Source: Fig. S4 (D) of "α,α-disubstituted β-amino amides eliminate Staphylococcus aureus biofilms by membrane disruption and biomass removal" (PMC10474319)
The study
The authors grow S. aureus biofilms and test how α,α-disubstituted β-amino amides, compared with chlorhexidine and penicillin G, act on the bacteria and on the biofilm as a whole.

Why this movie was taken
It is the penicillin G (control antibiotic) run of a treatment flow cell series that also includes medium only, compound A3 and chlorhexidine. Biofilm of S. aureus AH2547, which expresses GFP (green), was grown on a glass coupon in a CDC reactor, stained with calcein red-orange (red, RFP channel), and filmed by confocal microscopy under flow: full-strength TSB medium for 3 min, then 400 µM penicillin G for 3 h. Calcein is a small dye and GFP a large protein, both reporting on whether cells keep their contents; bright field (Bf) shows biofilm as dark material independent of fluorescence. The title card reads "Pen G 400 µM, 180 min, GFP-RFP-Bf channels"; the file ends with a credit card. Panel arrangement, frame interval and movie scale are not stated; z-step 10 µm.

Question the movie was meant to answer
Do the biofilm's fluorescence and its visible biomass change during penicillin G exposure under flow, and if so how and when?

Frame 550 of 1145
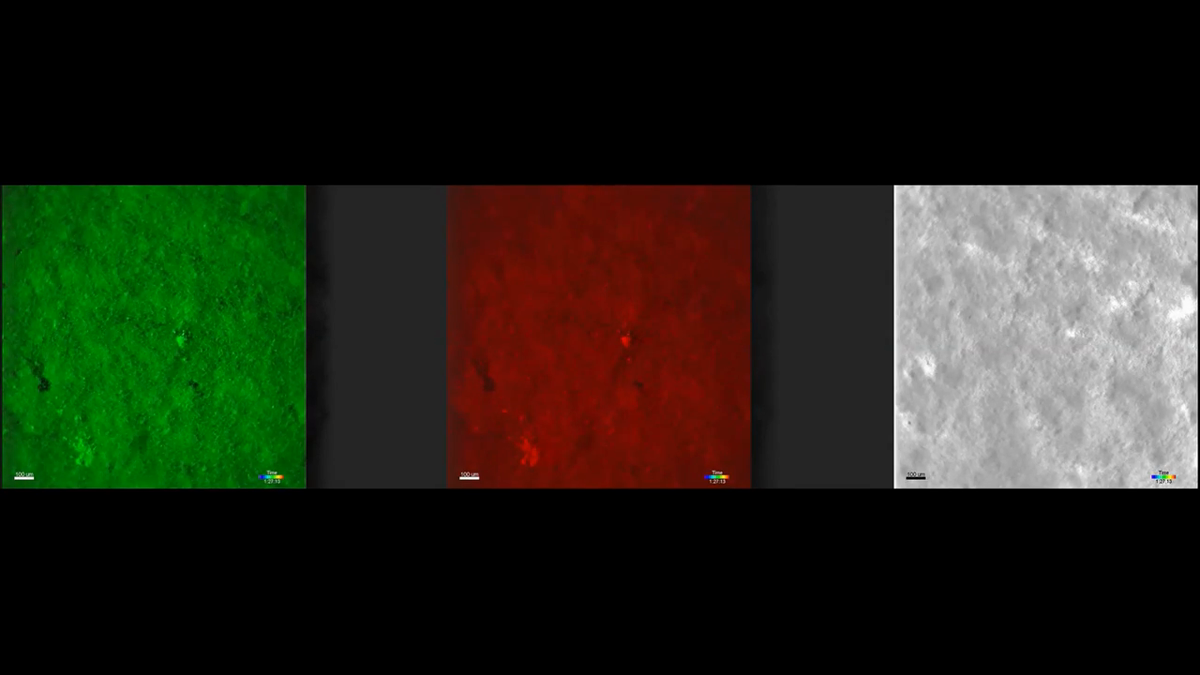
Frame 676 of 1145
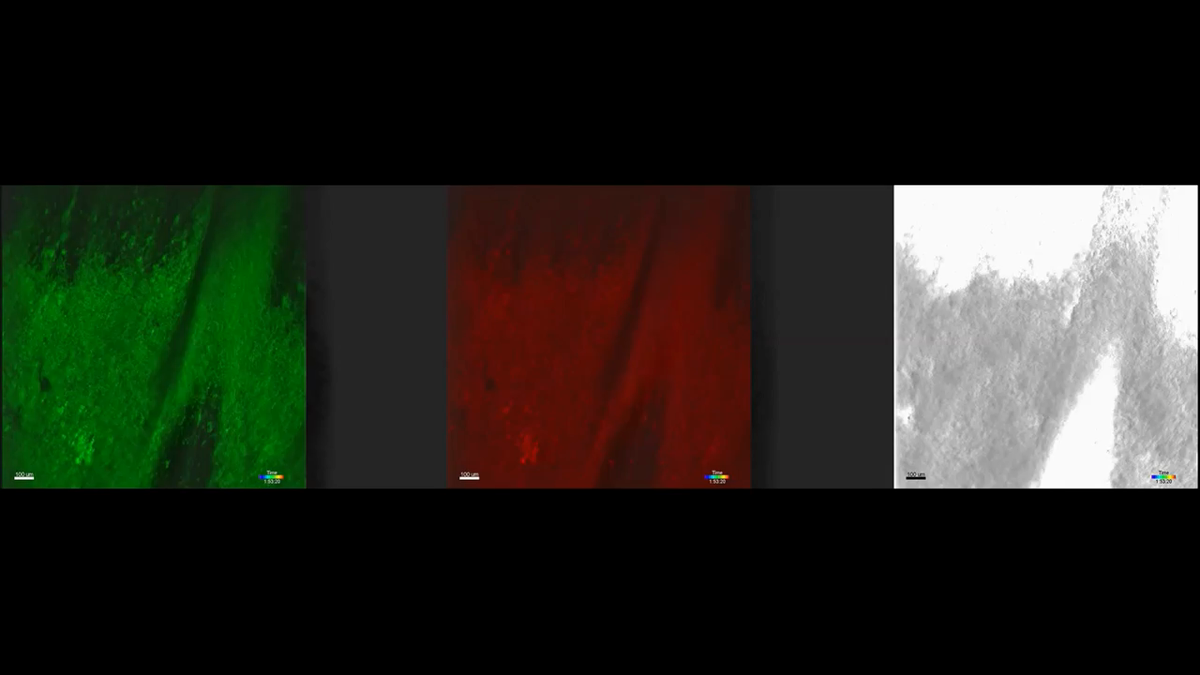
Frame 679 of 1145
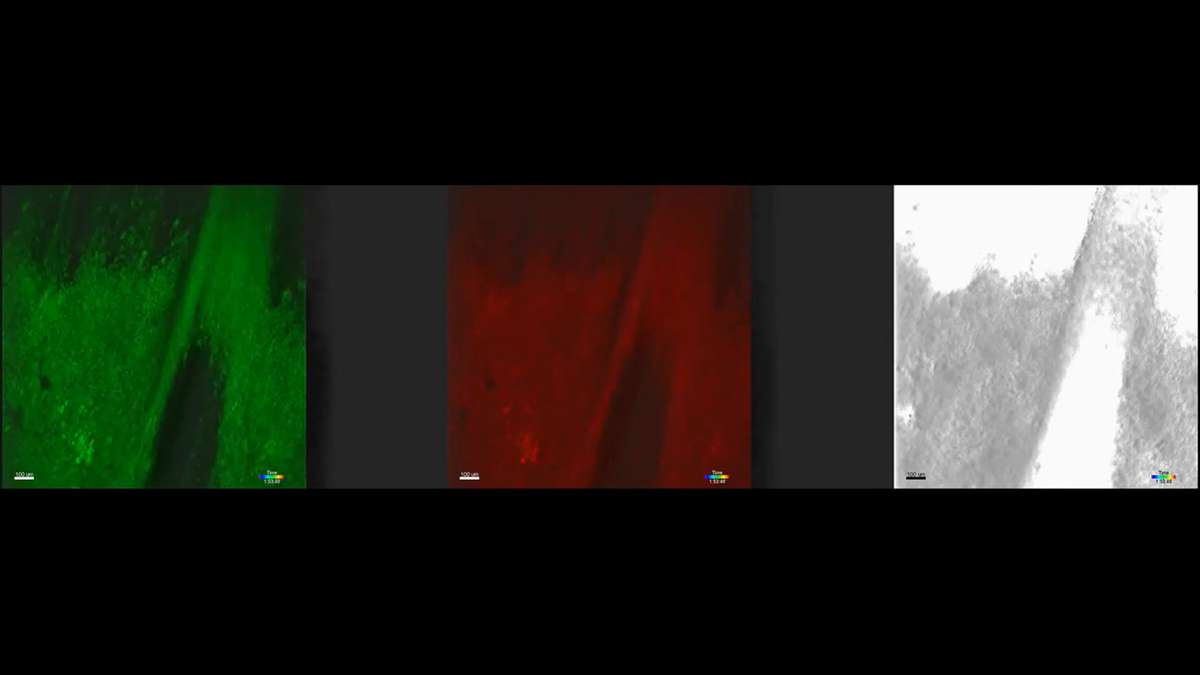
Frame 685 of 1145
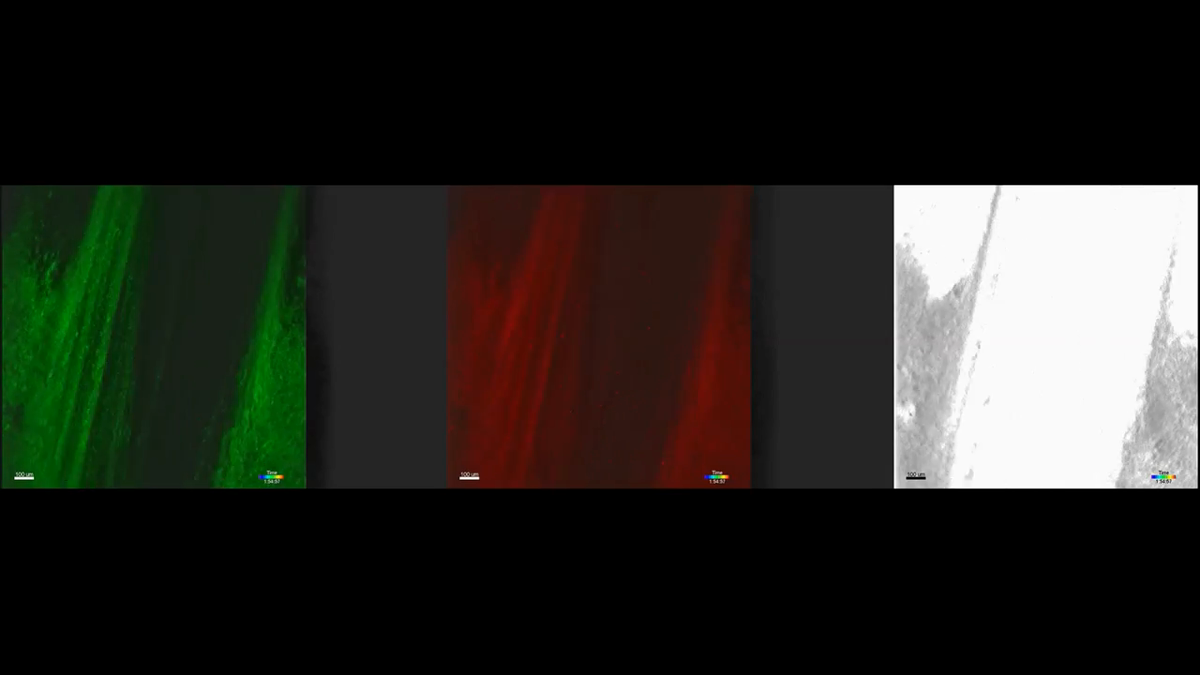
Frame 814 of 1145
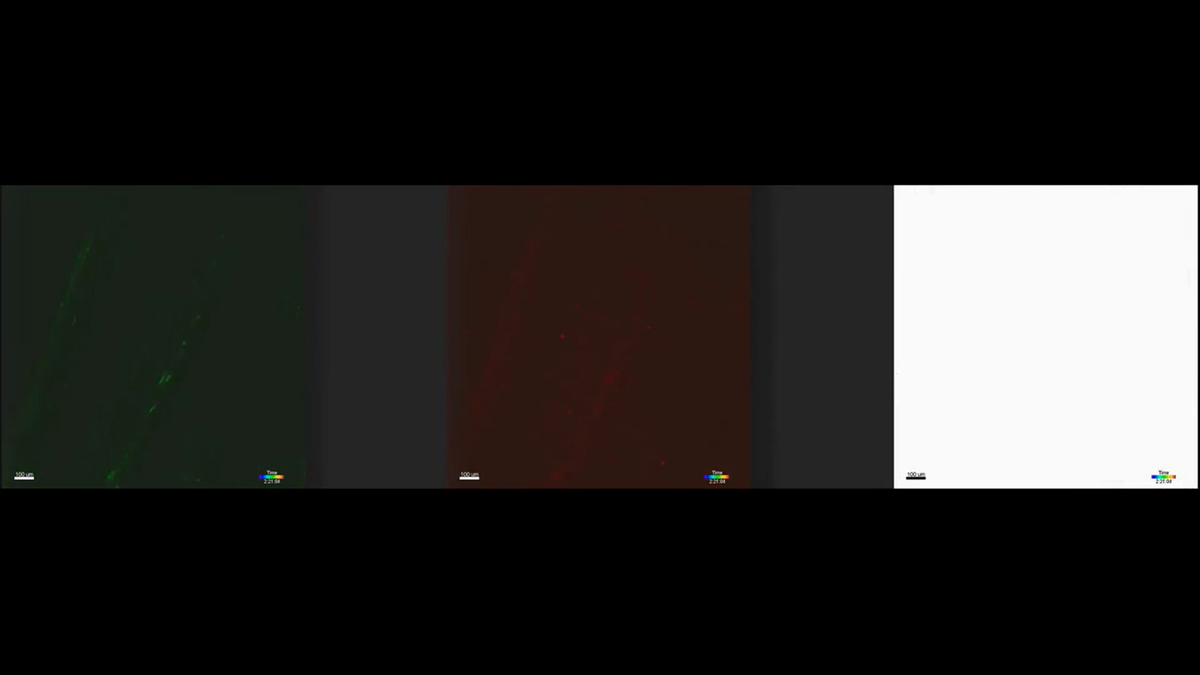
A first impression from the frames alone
Penicillin G run ends in delayed, coherent sheet detachment of a biofilm that is still fluorescent. The frames show the lawn attached for about an hour and a half, then torn and carried off within roughly 20 minutes. Flap, folds and strands keep both GFP and calcein as they leave. A cell-wall antibiotic would be expected either to lyse cells or to be tolerated; here biomass removal is uncoupled from loss of cell contents. The long delay would fit slow weakening through faulty wall growth, autolysin release or loss of wall-anchored adhesins (inference). According to the notes, the medium-only lawn stays in place. One run of each cannot establish that the drug is the cause.

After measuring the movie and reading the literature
Penicillin-treated biofilm fills in, then peels away
In one filmed run under flowing penicillin, a Staphylococcus lawn stayed attached for about 95 minutes while most of its gaps filled in, then tore away as sheets and strands over about 20 minutes while still glowing, though more dimly than at the start.

The tests that would establish penicillin as the cause (replicate flow runs, matched lawns, effluent counts) cannot be run here. What follows describes 1 of 1 penicillin movie against 3 others, one field each.

The event is real. The lawn stays in place until about 95-100 min on the movie clock, then loses nearly all bright-field biomass: 1% clear at 100 min, half at 114.5 and 99% at 119.4. It leaves as a torn sheet: an opening at one edge, a diagonal fold, a flap split by a V-shaped tear, then strands. GFP, calcein and bright field change together. None of the medium, A3 or chlorhexidine lawns does this.

Two corrections matter. First, the departing biofilm is fluorescent but dimmed. Before any opening GFP had fallen to 0.68 of its start, against 0.88 in medium, and calcein to 0.45 against 0.66; the GFP loss occurs in 9 of 9 regions. Remaining biomass at frame 685 is still twice the cleared GFP background. Removal precedes complete loss of fluorescence; it is not shown to be uncoupled from it. Static-tube killing of 0.4 log at 2 h leaves about 40% of cells culturable.

Second, the delay is not quiet. Contrast fell by more than half in 33 of 41 GFP voids and 32 of 33 bright-field gaps, against 10 of 25 and 8 of 43 in medium and 0 of 36 and 0 of 47 in chlorhexidine. The medium counts show that ordinary growth or settling contributes. Simple blur does not reproduce the change, although GFP fine texture also declined. One dark rod starts moving at around 50 min, and texture becomes restless before failure. Swelling, spreading or growth followed by mechanical failure is inference.

The source paper already reports the main result: penicillin 'started with erosion and resulted in complete dispersal'. Fig. 6 shows an attached lawn with narrower gaps at 60 min and fluorescent strands at 120 min. Latency, the 20 min collapse and the sheet-like mode are not described there. Erosion is not visible first: newly cleared area is at or below 0.08% through frame 601.

The nearest other paper opened reports agr-induced sloughing of S. aureus in flow cells over 1-2 days. Ten keyword searches found no matching penicillin sheet detachment, but cannot establish absence.

Penicillin as cause is about 65% likely; spontaneous sloughing of a patchier lawn remains open. Autolysins, adhesins and wall faults are untested. Interest is moderate, because the main result is printed and the added detail rests on one movie.

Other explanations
1. Spontaneous or mechanical sloughing of a patchy, weakly attached lawn (about 25-30%). For: single run, unmatched start (about 4% clear area), edge-first tearing. Against: medium lawn attached for 3 h; gaps were closing, 88% of initially clear pixels filled.
2. Bubble or flow disturbance (about 5%). For: folds along one axis. Against: motion growing over tens of minutes and staged tearing over about 19 min.
3. Substantial lysis or leakage first, removal its consequence (a mechanism within the drug explanation, about 30%). For: early GFP and calcein loss in 9 of 9 regions and 0.4 log killing at 2 h. Against: departing biomass well above cleared background.
4. Defocus or field shift (<2% for detachment). For gap filling it is disfavoured: coarse bright-field structure fell 8.72 to 4.86 and fine only 3.34 to 2.70, whereas a synthetic blur with similar coarse loss leaves fine at 0.3-0.5. Against this defence: GFP fine texture also fell, 3.59 to 2.52, and the medium movie has a late tilt/defocus with a blank at frames 1013-1017.
5. Ordinary growth fills the gaps. For: 10 of 25 GFP voids and 8 of 43 bright-field gaps also halved in medium. Against: after frame 181 only 6 of 25 and 2 of 43 did. Not excluded, since the medium lawn has shallower bright-field gaps.

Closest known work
NEAREST, OPENED: PMC10474319 (source): same movie, reports complete dispersal under Pen G. Left as new: sheet mode, kinetics, and unremarked gap filling.
PMC2329812 (opened by passages): S. aureus flow-cell biofilm sloughs over 1-2 days after AIP, via agr and proteases. Same: induced detachment under flow. Differs: inducer, time scale; no beta-lactam in passages read.
PMC3320603 (opened by passages): links methicillin resistance with biofilm type, including Atl/FnBP-dependent biofilm. Mechanistic lead only; no acute penicillin detachment in passages read.
PMC6116285 (not opened, abstract opening): endolysin plus depolymerase removes static and dynamic S. aureus biofilms; not penicillin.
PMC10025342 (not opened, abstract opening): beta-lactam effects on S. aureus biofilm by crystal violet and XTT.
Diaz-Pascual 2019, antibiotic-induced breakdown of V. cholerae biofilm: only its reference found, not opened; from memory it describes cell-volume increase and detachment, so a lead, not a test.

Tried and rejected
Stage shift or defocus as cause of detachment: rejected. Defocus as sole cause of gap filling: disfavoured. Erosion before the tear: newly cleared area at or below 0.08% through frame 601. Removal fully uncoupled from content loss: rejected, GFP and calcein fell faster than in medium before opening (9 of 9 regions). Gap filling unique to penicillin: narrowed, because a minority of gaps also filled in medium (10 of 25 GFP, 8 of 43 bright field) and 5 of 41 bright-field gaps in A3. Block displacements after frame 621 were unreliable (correlation 0.43 or lower) and not used. The first registration script failed and was rerun.

